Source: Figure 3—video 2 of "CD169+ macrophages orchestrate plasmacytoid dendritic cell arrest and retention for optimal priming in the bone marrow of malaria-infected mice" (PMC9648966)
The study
The authors use two-photon intravital microscopy of the tibial bone marrow in living, anaesthetised mice to follow pDCs and CD169+ macrophages during blood-stage infection with Plasmodium yoelii YM (Py YM), and test what TLR7, a sensor of single-stranded RNA, does in pDC behaviour.

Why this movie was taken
It compares two genotypes, both filmed 36 hr after Py YM infection. Left panel: WT PTCRA-EGFP reporter mouse; right panel: Tlr7-/y (TLR7-deficient) PTCRA-EGFP reporter mouse. pDCs express EGFP (green). CD169+ macrophages (labelled red) were marked with anti-CD169-PE antibody injected i.v. 16 hr before imaging. Each frame is an extended-focus view of a z-stack; the methods give 5 µm slices over 50 µm depth. Contrast and saturation were enhanced for the supplementary movies. Each panel has its own clock (h:mm:ss plus milliseconds): left about 0 to 26 min, right about 1 to 28 min. Scale bar 40 µm.

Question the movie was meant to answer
How do pDCs behave in infected bone marrow, and does this differ between WT and Tlr7-/y mice?

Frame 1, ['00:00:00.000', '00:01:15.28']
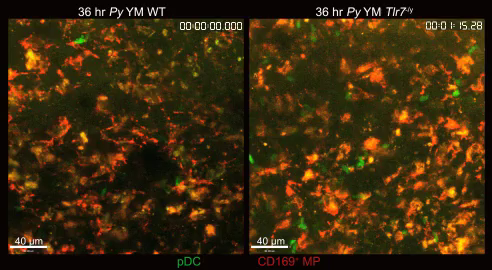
The marrow here holds two partners in the early response to malaria: pDCs, which carry EGFP, and CD169+ macrophages, resident phagocytes whose branched bodies thread the tissue between blood sinusoids. In other work, pDCs sense single-stranded RNA through endosomal TLR7, which signals via MyD88 and IRF7 to drive a burst of type I interferon. In lethal Py YM infection that burst comes at about a day and a half, and marrow CD169+ macrophages help activate the pDCs. Filming at 36 hr therefore asks whether pDCs patrol or settle against macrophages, and whether losing TLR7 changes that choice.

At the start, the WT field holds only a few clear pDCs, scattered among macrophages with long, thin processes. The Tlr7-/y field holds more, some in small groups and several right beside macrophages, whose bodies look blockier here. Doubly bright cells probably reflect autofluorescence, spectral overlap or stacked cells, so I would not count them as pDCs. The dark gaps may be vessel lumens or unlabelled marrow cells.

One projected frame cannot show motility, and apparent contact may be overlap in depth. The difference in pDC number could reflect genotype or simply the region chosen.

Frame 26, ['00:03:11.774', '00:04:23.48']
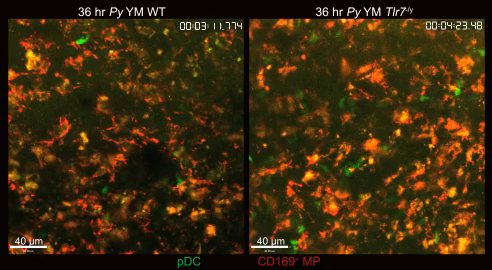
Over about three minutes the WT pDCs hold their ground: the three clearest, each close to macrophage processes, shift by 2 µm or less and change outline only slightly. The Tlr7-/y pDCs are more restless but not uniformly mobile. One leaves the flank of a macrophage and crawls about 10 µm into open space, roughly 3 µm/min. Two neighbours in the central group stretch toward each other into a nearly continuous strand within the first minute or so and stay joined. Another pDC beside a macrophage fades while a dim one appears some 35 µm away. The two are briefly visible together, so they are probably two cells changing depth, not one crossing the gap. Several others hardly move.

Macrophage bodies stay put in both mice, so the pDC shifts are not tissue drift. This fits a guess that RNA sensing through TLR7 gives a stop signal; in other work, TLR7-MyD88 signalling activates the pDC integrin CD11a/CD18, which would strengthen adhesion (PMC5693993). With so few WT cells and so short an interval, it is only a hint.

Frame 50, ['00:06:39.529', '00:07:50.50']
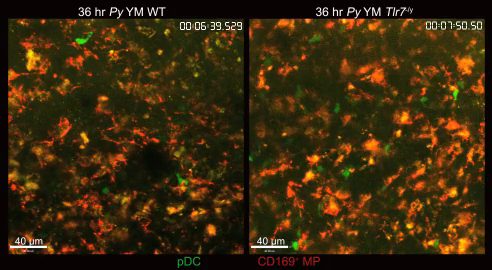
In the infected WT marrow the pDCs stay anchored but grow longer. Over another three and a half minutes the uppermost extends its process, taking the cell from about 14 to 20 µm end to end, and the pDC beside the dark gap draws out along a macrophage from about 8 to 17 µm, while their centres move 2 µm or less. This is probably actin-driven spreading of cells held by adhesion. In other work, pDCs arrested by Py infection also elongate against CD169+ macrophages (PMC5085251).

The Tlr7-/y pDCs keep both remodelling and moving. The central strand stays stretched at first, then draws in one end over one to two minutes and gathers into a single compact body; either the neighbours have bunched together, or one has slipped behind the other. The pDC that left its macrophage crawls about 8 µm further. Near the lower edge, one of a pair shifts about 5 µm toward its partner and fades beside it. The partner stays against its macrophage, and others hardly move.

Macrophages remain in place, so the contrast still fits a TLR7-dependent arrest, though much of the Tlr7-/y activity is shape change.

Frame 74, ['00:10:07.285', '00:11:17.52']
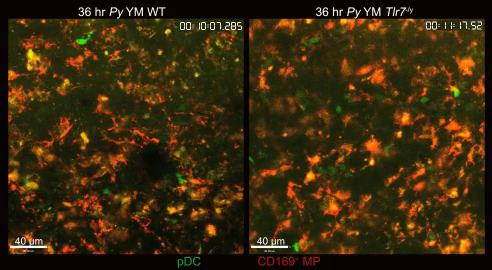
The Tlr7-/y pDCs go on rearranging instead of settling. The compact central body lasts only briefly: within about a minute it opens on the side away from the end it drew in, then loosens into several dim patches spanning roughly 25 µm. Separate patches favour two or more pDCs that had bunched together and are now shifting on. Their dimming probably means cells thinning or moving partly out of the imaged depth, since neighbouring macrophages stay bright.

The pDC that had been crawling through open space now pauses, moving only 1 to 2 µm, so TLR7-deficient cells can stop away from a macrophage. A pDC near macrophage processes fades from its place, while the elongated one beside a macrophage farther up rounds up with little travel. The pDC against the central star-shaped macrophage stays, so TLR7 is not needed for every lasting association.

The WT pDCs still hold their sites. The uppermost pushes its process farther and thickens it within about two minutes, then keeps it, reaching about 22 µm end to end. The cell beside the dark gap shortens slightly and takes a two-lobed outline. Such anchored reach probably widens each cell's contact with its surroundings, but these frames do not show signalling.

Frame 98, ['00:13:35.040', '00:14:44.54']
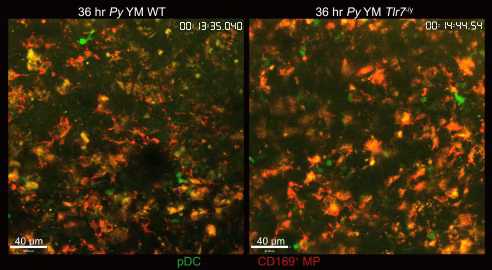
A Tlr7-/y pDC now makes contact with a macrophage. The solitary cell that had paused in open space holds for about a minute and a half, then stretches toward a small macrophage and slides onto its flank over the next minute or two, where its EGFP lines the macrophage's edge. The bright pDC by a macrophage at the tissue's edge is compact at first, then about two minutes in spreads into a ragged, lobed shape and shifts some 6 µm, its body now reaching away from that macrophage. That is probably actin-driven protrusion, so TLR7 loss abolishes neither approach nor exploration. The central cluster resolves into three rounded bodies lying apart, while the pDC near the star-shaped macrophage dims and slips about 5 µm along it.

In the WT, the uppermost pDC keeps its long process, and neither it nor the pDC beside the dark gap leaves its site. A third, dimmer pDC on the other side of the gap creeps about 2 µm along macrophages. The WT cells are thus clearly active, and the difference lies in displacement more than in shape change. Such anchoring could sustain macrophage signals to pDCs, though that remains a guess.

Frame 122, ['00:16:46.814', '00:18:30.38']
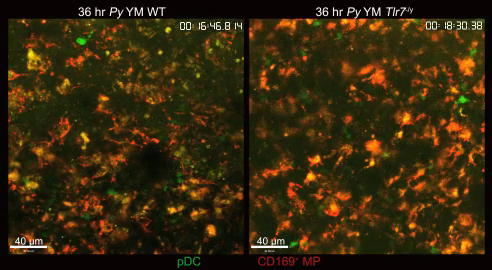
In the Tlr7-/y marrow, pDCs now leave macrophages as well as visit them. The pDC on the flank of the small macrophage slides along it, comes off the far side after about two minutes and moves away, so the contact lasts only about three minutes in all. The EGFP can be followed along the flank, so this is probably one cell. The bright edge pDC draws in its ragged outline and shifts only about 4 µm, yet a gap opens between it and its macrophage. Low in the tissue, another stretches about a minute and a half in, then ends roughly 16 µm away, about 4 µm/min overall. Elongation before displacement suggests amoeboid, actomyosin-driven crawling. The central cluster fades out, probably by dispersal or movement in depth, since nearby macrophages stay bright. The faint pDC by the star-shaped macrophage stays.

The WT uppermost pDC gathers into a rounder body at its site while its process thins but persists. The one beside the dark gap dims into two lobes, yet its centre moves less than 1 µm, so it is still anchored. The dim pDC across the gap creeps about 3 µm. The genotype contrast fits TLR7-dependent arrest, though few WT cells support it.

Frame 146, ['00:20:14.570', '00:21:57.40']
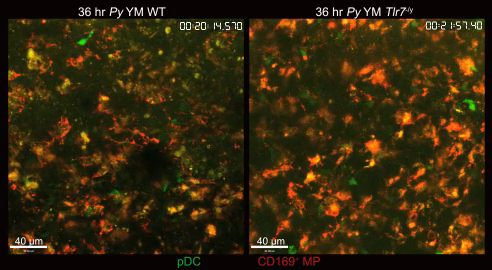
The Tlr7-/y pDCs keep moving through the marrow, partly in depth. One pDC brightens within about a minute in a space below the star-shaped macrophage, where there was barely any signal. It then keeps its place for two minutes or so, going from round to angular. It probably climbed into the imaged volume and paused without obvious macrophage contact. The bright edge pDC briefly puts out a faint process, bends into an arched shape and ends about 9 µm away, mostly in the last two minutes. That looks like slow amoeboid crawling, beyond the spreading seen earlier. The faint pDC by the star-shaped macrophage slips a few micrometres along it, and another that had held beside a macrophage process since the start fades from its place.

In the WT, the process of the uppermost pDC brightens at about two minutes and dims again, but it never disappears and the body holds its site. By the dark gap there are now two pDCs: the original two-lobed cell, dim but in place, and a small elongated one about 20 µm away that has newly brightened, probably by rising in depth. The contrast persists, less as moving versus stopped than as a difference in how firmly cells stay put.

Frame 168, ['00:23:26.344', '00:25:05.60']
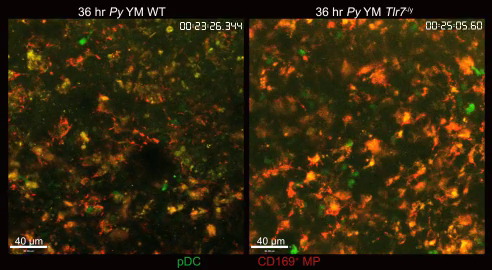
The Tlr7-/y pDCs gather again. The cell paused below the star-shaped macrophage is joined by dim neighbours after about a minute, and by the end several small patches span roughly 20 µm. They probably rose from deeper marrow, though one cell splitting into lobes could look similar. Their arrival in open space suggests pDCs can group without TLR7 and without obvious macrophage contact, perhaps along a shared chemokine cue. The long-lasting pDC by the star-shaped macrophage fades out within the first minute, while another brightens on a neighbouring macrophage, so partners change. The bright edge pDC crawls about 5 µm further, rounds up and slips back about 3 µm. Another, beside a macrophage at the same edge, brightens and lengthens.

In the WT, the uppermost pDC stays at its site; its process fades late and seems shorter. The whole WT field is also dimming, so true withdrawal is only probable. By the dark gap, the small elongated pDC keeps its place, but the original two-lobed cell fades from the site it had held since the start, by death, departure in depth or loss of focus. The contrast remains one of persistence: WT cells hold sites, while Tlr7-/y cells alternate pauses with movement.

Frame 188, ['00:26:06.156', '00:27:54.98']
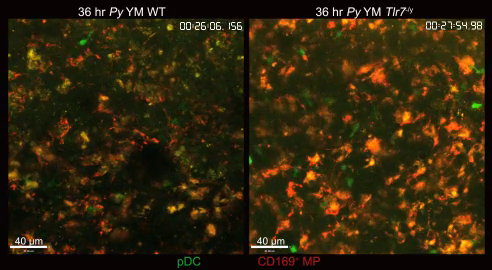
In the Tlr7-/y marrow, a pDC now leaves its macrophage: the one that had brightened on the star-shaped macrophage's neighbour stretches after about a minute, then its body clears the site and ends roughly 14 µm away, about 6 µm/min. The drawn-out intermediate favours one crawling cell, probably protruding at the front and then detaching its rear. It had been there only a few minutes, so this looks like a brief visit, unlike the earlier long association with the star-shaped macrophage. In the open group below, one small patch dims and two bodies remain, while another pDC enters late at the tissue's edge. The bright edge pDC slides about 6 µm in the first two minutes or so, then pauses.

In the WT, the uppermost pDC keeps its site with a faint process but shows no clear new extension. The small pDC by the dark gap shrinks and disappears faster than the field dims, so it probably moved in depth. A dim pDC among macrophages lower down stays put. The contrast still fits TLR7-dependent arrest, but one WT cell now carries most of it.

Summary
PDCs are the marrow's major source of early type I interferon. In other work they sense Py RNA through TLR7-MyD88 and are primed by CD169+ macrophages (PMC5085251). Macrophage bodies stay in place in both mice, forming a scaffold on which pDCs move or settle.

In the WT, the uppermost pDC grows one long process over the first 8 min and rounds its body near 15-17 min as the process thins, yet ends only about 3 µm from its start. The pDC by the dark gap lengthens along a macrophage, becomes two-lobed and holds its site to about 22 min, then fades. A second pDC shows 20 µm away at about 18-25 min. A dim pDC across the gap creeps about 12 µm in 23 min.

In the Tlr7-/y, one pDC leaves a macrophage, crawls, pauses in open space at about 8-12 min, visits another macrophage for about three minutes and moves on. The central group bunches, loosens and fades by about 18 min. The edge pDC spreads near 14 min, detaches from its macrophage and ends about 23 µm from its start.

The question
The movie answers largely yes, within one field per genotype. After 5 min, about 80% of the WT pDC area is still occupied by pDC, against about 60% in Tlr7-/y; after 10 min, about 55% against 33%. WT pDCs mostly change shape in place, while Tlr7-/y pDCs alternate pauses with moves and exchange macrophage partners. The clearest contrast is the uppermost WT pDC against the Tlr7-/y edge pDC, compared across the first frames, 13:35/14:44, 20:14/21:57 and 26:06/27:54.

This fits TLR7-dependent arrest. In companion movies, uninfected pDCs of either genotype keep their places less well than infected WT pDCs, and the Tlr7-/y side of a partial chimera again loses place faster. The difference is not absolute: one Tlr7-/y pDC beside a macrophage process holds within about 4 µm for 17 min, and one WT pDC creeps. Few WT cells and projected depth limit the inference. The WT field also dims and blurs in the second half, so late pDC loss there may reflect bleaching or focus. Contact and interferon signalling are not demonstrated.

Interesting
1. The uppermost WT pDC grows from about 12 to 22 µm without moving its body. It may be sampling macrophage surfaces or soluble cues while anchored. In other work, TLR7-MyD88 signalling activates CD11a/CD18 integrin in pDCs and enhances interferon (PMC5693993), a plausible anchor. I am confident of the shape change and unsure of its purpose. CD11a blockade during imaging, with an interferon reporter, would test it.

2. Tlr7-/y pDCs gather in open space at 22–25 min, without obvious macrophage contact. A shared chemokine could draw them independently of TLR7, or they may simply meet by chance. My confidence is low, because depth movement or one lobed cell could look similar. Tracking cells in 3D against randomised tracks, then blocking CXCR4 or CCR2, would help.

3. Tlr7-/y pDCs still reach macrophages but some stay only minutes, so TLR7 may act on keeping contact rather than on finding it. My confidence is moderate: two visits were followed, and overlap in depth could pass for contact. Macrophages differ only slightly in thickness between fields, so an altered scaffold is a weaker explanation. Measuring 3D contact times for WT and Tlr7-/y pDCs labelled differently in one marrow would test it.

